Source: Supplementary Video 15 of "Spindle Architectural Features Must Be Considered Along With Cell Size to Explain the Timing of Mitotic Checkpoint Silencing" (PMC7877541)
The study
The authors made tetraploid (4N) clones from human DLD-1 colorectal cancer cells by blocking cytokinesis with dihydrocytochalasin B and growing up single cells. They compare the clones with the parental cells to ask how cell size and spindle geometry relate to the timing of mitosis and of spindle checkpoint silencing.

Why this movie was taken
It is the example for clone L2, one of four DLD-1 4N clones (S1, S2, L1, L2), in a set with one movie per cell line. Live, unlabelled cells, with no drug treatment stated for this movie, filmed by phase contrast with a 20X objective; there is no fluorescent marker. Single panel. One image every 3 min, 59 frames; the printed clock runs from -72 to 102 min, with zero a reference point chosen by the authors. Scale bar 25 µm. Yellow arrowheads in the opening and closing frames mark the cell to follow, or what comes from it; neighbouring cells are also in view.

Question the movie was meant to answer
How does a cell of this clone go through mitosis, and how long does it take?

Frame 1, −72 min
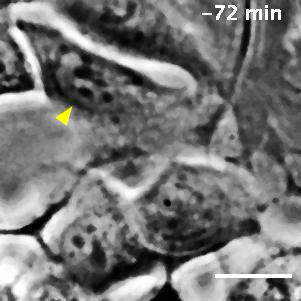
The cells here are human colorectal cancer cells with a doubled genome, growing as a dense but incomplete sheet. A tetraploid DLD-1 cell entering mitosis must condense about twice the parental number of chromosomes, break down its nuclear envelope and attach every kinetochore to a spindle. Unattached kinetochores produce the checkpoint complex that restrains APC/C; once the last ones attach, that signal is silenced, cyclin B and securin are destroyed, and the sisters separate. More kinetochores, a larger cytoplasm that dilutes the signal, and a different spindle geometry could each shift this timing, which is why the authors compare clones.

The marked cell is still flat, spread and held between its neighbours, so it has not rounded up for mitosis. Dark, compact bodies near the arrowhead, probably nucleoli, suggest an intact nucleus at one end of the cell, with granular, organelle-rich cytoplasm stretching away from it. I see no condensed chromosomes or metaphase plate, so it is most likely in interphase, probably G2 given what follows is meant to be a division, although early prophase is hard to exclude without a DNA marker. The even area bordering its nuclear end has no nucleus, nucleoli or granules, so it is most likely bare substrate: a gap in the sheet rather than a neighbour. The marked cell therefore has one largely free side.

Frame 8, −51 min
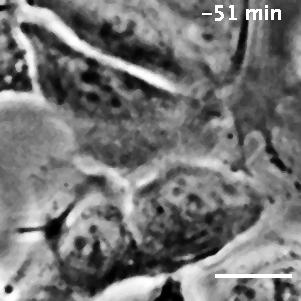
The marked tetraploid cell is still in interphase, probably G2, and has not committed visibly to mitosis over these 21 minutes. Its presumed nucleoli keep nearly the same arrangement, and the cell remains spread between its neighbours. Nucleoli normally disperse during prophase as CDK1 shuts down ribosomal RNA synthesis, so their persistence argues against nuclear envelope breakdown or advanced chromosome condensation, though early prophase could escape detection without a DNA marker.

The epithelium around it is remodelling. The small neighbour below gradually draws in its tapered end and gathers its cytoplasm around a nucleus that still shows dark nucleoli, so this is probably actomyosin-driven retraction rather than mitotic rounding. The marked cell's lower border shifts as well, and the dark recess there fills until it meets the cell below along a bright cleft. The bare patch beside its nuclear end persists. Such rearrangement is known from interphase epithelial sheets, whose cells continually adjust their contacts and traction.

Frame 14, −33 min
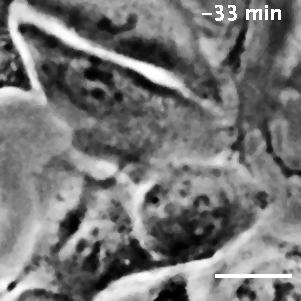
The marked tetraploid cell still shows no sign of nuclear envelope breakdown. Its presumed nucleoli remain dark and compact inside a faint oval nucleus, so CDK1 has probably not yet reached full mitotic activity. The cell's margins may be starting to change: the cleft along its upper side gradually lengthens toward the end of the cell away from the nucleus, and its phase halo brightens. That fits an edge becoming steeper as contact with the upper neighbour loosens, which could be an early step toward rounding, but the neighbour pulling back would look the same.

Below, the small neighbour reverses the retraction noted earlier. It pushes out a pale, thin lobe, probably an actin-driven lamella, toward the marked cell, and the dark gap beside it narrows. Its nucleoli persist, so this is interphase spreading. The continuous cleft under the marked cell breaks up by −36 to −33 min, suggesting new contact or overlap between cells there.

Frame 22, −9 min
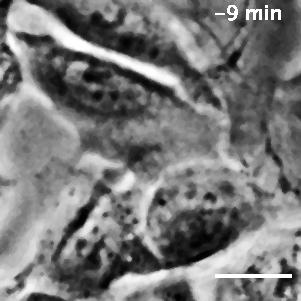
The marked tetraploid cell now seems to be preparing for mitosis, though its nuclear envelope has probably not broken down. Its nucleus stands out as a clearer oval with a darker surround, and its interior looks more finely mottled by −12 to −9 min. Chromatin condensing in prophase would produce this, but so would a thickening cell or a small focus change. The dark nucleoli are still recognisable, so nucleolar disassembly is incomplete.

The cell's far end, away from the nucleus, gains a sharper, brighter border late in the interval, where it had blended into its neighbours. This supports early retraction and steepening of the edge, probably from weakening substrate adhesions and rising cortical tension. The cell remains elongated, so true mitotic rounding has not happened.

The lower neighbour keeps its broad, granular lobe and its nucleoli, so it remains in interphase. The bare patch beside the nuclear end narrows on the side away from the marked cell, probably as thin margins of neighbouring cells creep over it.

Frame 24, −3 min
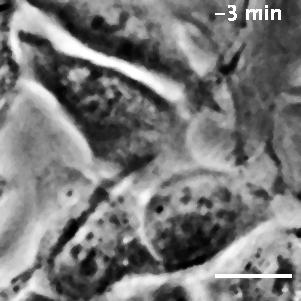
The marked tetraploid cell now looks to be in late prophase, at or close to nuclear envelope breakdown. Two round nucleoli are still recognisable at −6 min, although the nuclear outline has already blurred. By −3 min neither the nucleoli nor the oval boundary can be picked out with confidence, and coarse mottling fills the region. Rising CDK1 activity would explain this by dispersing nucleoli, condensing chromatin and dismantling the lamina. Phase contrast cannot show exactly when the envelope opens, and the thickening cell also blurs detail.

Rounding is now under way and fast. The far end draws back by roughly 12 µm in 6 min, and the cytoplasm gathers into a darker, more compact body, as expected when focal adhesions disassemble and RhoA-driven cortical tension rises. In HeLa cells, rounding begins about 6 min before envelope breakdown (PMC3763371), so this order is expected. The side facing the bare patch also thickens and steepens, gaining a bright halo as the patch grows beside it. The pale, rounded area left at the far end is probably newly exposed substrate, though a bleb or a neighbour's thin protrusion is possible. The lower neighbour keeps its nucleoli.

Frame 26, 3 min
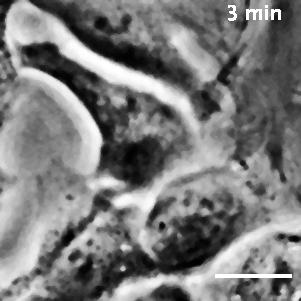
The marked tetraploid cell has most likely passed nuclear envelope breakdown and entered prometaphase: its nucleoli and nuclear outline do not return at 0 or 3 min. The authors designate zero as cell rounding, which fits the steepening outline here, so zero is not itself a measure of breakdown, although breakdown probably falls within a few minutes of it. With the envelope open, microtubules can reach the chromosomes, and unattached kinetochores should now be holding APC/C in check.

Its contents reorganise quickly. A dark, compact mass, vague at 0 min and about 15–20 µm across by 3 min, gathers toward the lower side, away from the old nuclear site, while paler, coarse granules lie above it. This could be condensed chromosomes with the forming spindle, or simply thickened cytoplasm; no metaphase plate is resolved. The far end becomes blunt with a curved bright halo, and the lower border bulges, but a tapered tail remains, so rounding is incomplete.

The bare patch expands as the cell's side withdraws, leaving the tail stretched along its edge. At the far end, the exposed area loses its separate outline as the cell's own halo brightens beside it.

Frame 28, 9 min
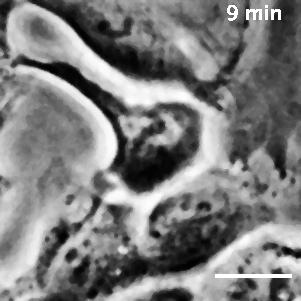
The marked tetraploid cell is now probably in prometaphase, gathering its chromosomes toward a plate. By 6 min a dark, irregular bar about 10–13 µm long crosses the old pale granular region, and it persists at 9 min with a knob at one end and a ragged opposite end. Pale zones flank it on both sides, as expected where a spindle excludes organelles. Its uneven outline suggests that congression is incomplete, so some kinetochores probably still sustain the checkpoint, although attachment cannot be seen here.

This makes the large dark mass below, noted earlier as possible chromosomes, more likely thick, organelle-rich cytoplasm; by 9 min it extends as a rim around the pale area.

Cortical rounding continues: the cell body becomes compact, with a thick halo along its steepened far edge. On the opposite side the cell withdraws about 4 µm more from the bare patch, leaving a narrow tail that probably stays anchored at its tip. A second bare area opens on the tail's other side, where the cleft with the upper neighbour widens. The lower neighbour keeps dark nucleolus-like bodies, consistent with interphase.

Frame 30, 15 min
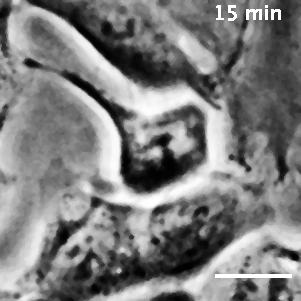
The marked tetraploid cell is probably still in prometaphase, with chromosomes that have not settled into one straight plate. The presumed chromosome bar becomes darker and more compact near its knob by 12 min, while a second dark arm joins that end to the mass below. By 15 min the arrangement is a crooked T or Y with pale pockets between its arms. Late-congressing chromosomes, a tilted plate or a three-poled spindle could each look like this. Tetraploid cells can inherit extra centrosomes, but no poles are visible, and overlying cytoplasm could form part of the arm. I see no chromosome separation, so APC/C is probably still restrained.

Rounding continues slowly. The tail thins and its tip retracts about 4 µm, as expected when remaining adhesions let go, and the bare strip between the tail and the upper neighbour broadens. The body stays angular, probably because the tail and remaining adhesions still pull on it. Beneath it, interphase cytoplasm fills the bright cleft, so contact there probably tightens.

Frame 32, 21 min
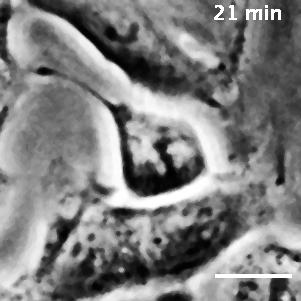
The marked tetraploid cell is probably finishing congression, gathering its chromosomes into a single plate. The crooked T or Y resolves in steps: by 18 min the side arm has reduced to a separate dark clump beside an upright bar, and by 21 min the clump is gone as a distinct body and one slightly bent bar remains, with a pale zone on each side. Late chromosomes joining the plate would explain this, as would a rotating plate seen more edge-on. Two flanking clear zones fit a bipolar spindle and weaken the three-poled reading, without excluding it. The bar still merges with the dark cytoplasm below, so its full length and any stragglers are hidden. No separation is visible, so the checkpoint may still be active or only just being silenced.

Rounding continues as the angular corner at the far end smooths between 18 and 21 min. The tail thins to a strand, and its bulbous tip retracts about 5 µm, probably as the last adhesions release.

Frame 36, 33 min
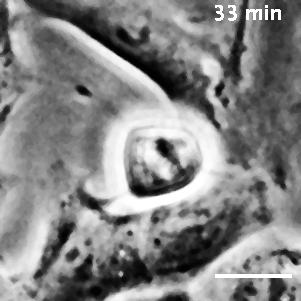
The marked tetraploid cell is probably in late prometaphase, with most chromosomes drawn toward one plate. At 24 min the presumed plate is kinked, and at 27 min a small arm hooks from its upper end. By 33 min the arm has faded and a straighter, oblique bar about 11 µm long remains between two clear zones. Late congression or a turning spindle could produce this, and the bar's thick upper end means stragglers or a tilt remain possible. No sisters have separated 33 min after the authors' rounding mark, so APC/C has probably not yet triggered anaphase.

Rounding nearly completes, fastest at the end: the last tail-side corner disappears between 30 and 33 min, leaving a body about 25 µm wide within a full halo. The tail's bulb travels about 14 µm toward the cell while its strand fades, so the last long attachment is probably being reeled in or has become too thin to see. The two bare areas on either side of the tail merge into one as the tail leaves, as expected if both are uncovered substrate.

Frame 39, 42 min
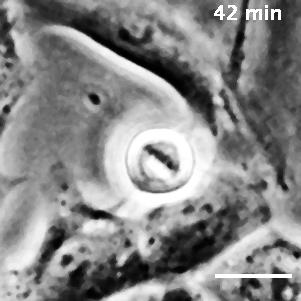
The marked tetraploid cell has now reached metaphase, with its chromosomes in one tight plate. The presumed plate is short and thick with a fuzzy upper edge at 36 min, then beaded at 39 min with small dark bodies off its upper end. By 42 min it is a straight, even bar about 13 µm long, turned roughly 20° since 33 min, and those bodies are no longer distinct. Final chromosomes joining the plate would explain this, as would a spindle rotating edge-on. Clear zones on both sides support a bipolar spindle. No sisters have separated, so APC/C may already be active below the threshold for separation; checkpoint silencing itself is invisible here.

Rounding finishes mainly by 39 min: the flat lower side curves and the body tightens to about 21–22 µm across, while the dark crescent thins to a faint rim, probably as cytoplasm redistributes in a taller cell.

The dark body on the bare patch is the tail's old bulb, now moving about 5 µm closer to the cell with no strand resolved between them. A retraction fibre too thin to see probably still tethers it.

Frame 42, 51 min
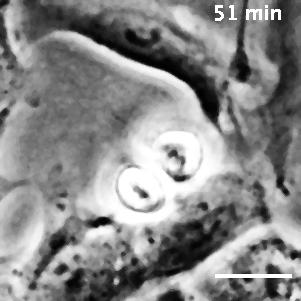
The marked tetraploid cell leaves metaphase between 42 and 45 min and has largely divided by 48 min. At 45 min two chromosome groups lie about 8–9 µm apart, on either side of the old plate. By 48 min they are about 14 µm apart, and a deep furrow has shaped two rounded daughters of similar size, about 15 µm across. Separase cutting cohesin would free the sisters; spindle elongation and a RhoA-driven actomyosin ring would then separate them and cleave the cytoplasm. Anaphase therefore began 42–45 min after the authors' zero, which marks cell rounding. The two-way split supports a bipolar spindle over a three-poled one.

Since cyclin B and securin take minutes to destroy, APC/C was probably already active by 42 min.

Separation then slows. The upper daughter's chromosomes look hooked at 51 min, perhaps from tilt or early decondensation; no reformed nucleus or midbody is resolved. The tail's old bulb shifts about 15 µm to the notch between the daughters by 48 min and is no longer seen at 51 min. It was probably pulled in by a tensed retraction fibre and absorbed or hidden by the daughters.

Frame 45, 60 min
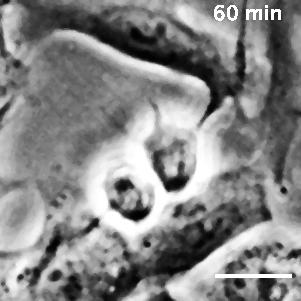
The two daughter cells are leaving mitosis and starting to lose their rounded shape. Little changes by 54 min, then the upper daughter changes quickly: by 57 min it tapers and its glare gives way to visible internal detail, and by 60 min it is about 20 µm long, up from about 16 µm. Falling CDK1 activity lets phosphatases relax the stiff cortex and adhesions rebuild, so this is probably a thinning, early-spreading cell. The lower daughter lags by roughly 3 min: its chromosome bar persists at 54 min, becomes a clump at 57 min and merges into coarse dark mottling by 60 min.

In the upper daughter, dark material frames a pale centre about 5 µm across, possibly a reforming nucleus ringed by organelles, though I see no definite envelope or nucleoli.

The upper daughter also reaches onto the bare substrate that its mother left: a thin process extends from its outer end, faint at 57 min and clear at 60 min, while a second strand links its other shoulder to the upper neighbour. These could be new protrusions or retraction fibres becoming visible.

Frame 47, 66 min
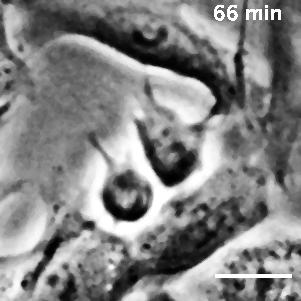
The two daughters are respreading at different rates, both by reaching onto the bare substrate on the side away from the lower interphase cell. That is the ground their mother covered before rounding. The upper daughter leads: its blunt top becomes ragged by 63 min, then fans into a thin, pale, granular sheet with drawn-out corners by 66 min, while its lower end stays thick and dark. Falling CDK1 activity and renewed Rac-driven actin assembly and adhesion would probably allow this polarised spreading. Its process lengthens by about 5 µm by 63 min, then broadens where it joins the cell. A pocket of bare substrate is left between its sheet and the upper neighbour.

The lower daughter's body stays round, about 16 µm across, but by 66 min a thin process about 12 µm long, bulbous at its tip, projects across the bare patch. It could be new growth or a retraction fibre becoming visible; in other cultured cells, daughters respread along such fibres to re-occupy their mother's footprint (PMC7614879). Both daughters retain pale centres, but no reformed nuclear envelope or nucleoli are certain.

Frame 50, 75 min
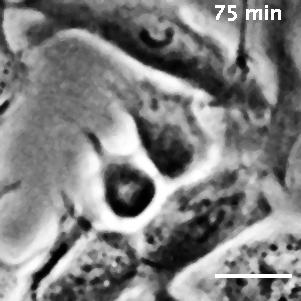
The upper daughter is rapidly re-establishing a flat, adherent shape, while its sister remains rounded. Its granular sheet advances steadily over the bare substrate, and by 75 min the cell is about 30 µm long. The process noted earlier is absorbed into the sheet, and dark granules move outward with the margin. Rac- and Arp2/3-driven actin assembly with new adhesions would probably explain this. The bare pocket between the sheet and the upper neighbour shrinks at each step and is almost gone by 75 min, so the daughter is regaining contact with that neighbour.

The upper daughter's pale centre fades by 72 min into mottled, thick cytoplasm, weakening my suggestion that it was the reforming nucleus; the true nucleus remains unresolved.

The lower daughter keeps its dark rim and pale centre at about 16 µm across. Its process tip stays nearly fixed while the base widens into a corner of the body by 75 min, favouring an anchored fibre guiding respreading over fresh outgrowth. Their shared exit from mitosis has therefore not synchronised respreading; local contacts may contribute.

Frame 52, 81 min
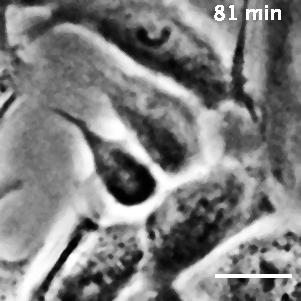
The lower daughter now breaks its rounded shape and begins polarised respreading, roughly 15–18 min after its sister. Its process lengthens steadily, the tip moving about 7 µm in each 3 min step across the bare patch, while the base widens until the body is a teardrop by 81 min. The opposite, rounded end shifts about 3–4 µm the same way, so the cell is probably relocating cytoplasm as well as extending. Falling cortical tension, Rac-driven actin assembly and new adhesions would explain this.

The moving tip means that the process is no longer only an anchored fibre: it is growing out, perhaps along a finer fibre left by the mother. The upper daughter's process went through the same lengthening and widening.

The upper daughter keeps flattening: its dark, thick end pales and narrows, and its sheet thins until its leading margin fades into the bare substrate with no clear boundary. The lower daughter's pale centre fades into small patches, so it too is a doubtful nucleus; neither reformed nucleus is resolved.

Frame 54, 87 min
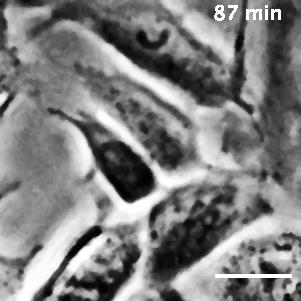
The lower daughter has switched from extending its process to filling it with cytoplasm. The tip, which had advanced about 7 µm per frame, stays put through 84 and 87 min and swells slightly, perhaps because it has made a new adhesion. Meanwhile the base broadens into a grey cone with a second small corner, the rounded rear becomes straight-sided and angular, and the bright pocket between the sisters shrinks to a streak. Residual mitotic cortical stiffness is therefore probably giving way. The thick, dark body, about 20 µm long, is now set off from the paler cone; its pale centre elongates at 84 min and then darkens, supporting moving cytoplasm over a nucleus.

The upper daughter thins further. Its solid dark end breaks up into discrete granules, probably organelles, which line up along an axis now about 45 µm long, consistent with transport along rebuilt interphase microtubules. Neither nucleus is resolved.

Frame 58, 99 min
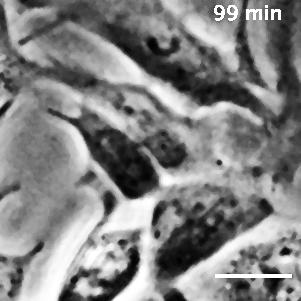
The two daughters are settling back into the epithelium, and over this interval they come into contact or overlap. The lower daughter's process tip has not moved since 84 min, while its body widens toward its sister. By 96 min it interrupts the bright cleft between them, leaving one streak on each side by 99 min. Its uniformly dark interior becomes mottled and its rim less sharp, as expected if the cell is thinning as cortical tension falls and adhesions rebuild. Whether cadherin junctions are forming cannot be seen.

The upper daughter's row of granules breaks up from 93 min. By 99 min it has a pale zone holding a compact dark body beside a dark oval about 12 µm long with small dots. Either could be a reforming nucleus with nucleoli, but I cannot choose between them. A dark band now crosses the bare patch and splits it in two, probably the upper daughter's sheet meeting a neighbour's margin, so the gap opened by the division is being covered again.

Near the lower-left granular cell, a thick dark process thins stepwise and is almost gone by 99 min, through retraction or flattening.

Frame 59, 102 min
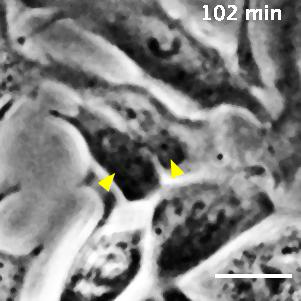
The tetraploid cell's division ends with two separate daughters that are still respreading, and the arrowheads now mark one on each side of the remaining cleft. Their contact or overlap probably extends a little: the upper part of the bright streak between them greys and narrows, as expected if thinning margins press together, although junctions cannot be seen. The lower daughter's process tip stays put, while its dark body becomes slightly more mottled, consistent with continued slow flattening.

The upper daughter's dark oval keeps its central dot in place, which mildly favours a nucleus with a re-forming nucleolus. The compact body in the pale zone also persists, so the choice remains open. Above it, the dark band across the bare patch lengthens by roughly 4–5 µm, probably a cell edge extending over free substrate, but its owner is uncertain.

Counted from the authors' zero, which marks cell rounding, this cell took 42–45 min to reach anaphase and divided in two by about 48 min. One cell cannot show whether that is typical of L2, and checkpoint silencing was inferred, never seen.

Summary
A mitotic cell couples chromosome attachment to division: unattached kinetochores restrain APC/C, and once that signal stops, loss of securin and cyclin B allows sister separation and mitotic exit. The marked tetraploid DLD-1 cell stayed spread, with presumed nucleoli, until about −9 min. Its far end retracted quickly between −9 and −3 min as nucleoli and nuclear outline faded, so envelope breakdown probably fell within a few minutes of zero, which the authors define as cell rounding. As the cell withdrew, it left bare substrate and a thin tail. The presumed chromosomes formed an irregular bar by 6–9 min, a crooked T or Y at 15 min and a single bar at 21 min. Rounding was nearly complete by 33 min and finished by about 39 min, and the straightest plate appeared at 42 min. Two chromosome groups were apart at 45 min, and a deep furrow separated similar-sized daughters by 48 min. The upper daughter began respreading at 57–60 min; the lower showed a process from 66 min but kept a round body until about 78–81 min. Both spread back over the bare ground. At 102 min they were still flattening, touching or overlapping. No checkpoint or APC/C activity was imaged.

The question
The movie answers this partly: clearly for this cell's course, less so for the clone. The cell rounded, gathered its chromosomes into one plate and divided in two. Anaphase began 42–45 min after the rounding mark and furrowing was deep by 48 min; frames at 0, 42, 45 and 48 min show this. Zero falls early in a gradual rounding: retraction starts before it and a full round outline comes more than 30 min later. Envelope breakdown, between roughly −6 and 3 min, is inferred from vanished nucleoli. Alignment is less certain: the plate looked nearly straight at 33 min but was beaded at 39 min, so the delay from full alignment to anaphase could be about 3–12 min. In the authors' parental example, using the same zero, two furrowed daughters are present by 36 min, but single cells cannot represent L2 or establish a difference.

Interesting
First, the chromosomes passed through a T or Y arrangement at 15 min before dividing two ways. This could be a transient multipolar spindle whose extra poles clustered, which can leave merotelic attachments, or merely late chromosomes or tilt. Confidence in multipolarity is low. Filming labelled centrosomes and chromosomes, and scoring lagging chromosomes, would test it.

Second, the sisters respread 15–18 min apart. The lag is clear; its cause is not. Unequal neighbour contact or inherited adhesion remnants are possible. Isolated cells on micropatterns, with paxillin and actin reporters, would separate these.

Third, the mother's tail and the daughters' processes ran across the same bare patch. The tail's bulb was reeled toward the cell for half an hour, then shifted about 15 µm as the cell cleaved and was no longer seen by 51 min. Both daughters later extended toward the side it came from. Elsewhere, retraction fibres guide daughters back into their mother's footprint (PMC7614879), so leftover fibres could steer respreading here, but daughters might simply enter the nearest free space. That the patch is cell-free is well supported by its even texture and lack of a nucleus, though a very thin lamella cannot be excluded. A membrane label would show any fibres, and cutting them by laser would test guidance.

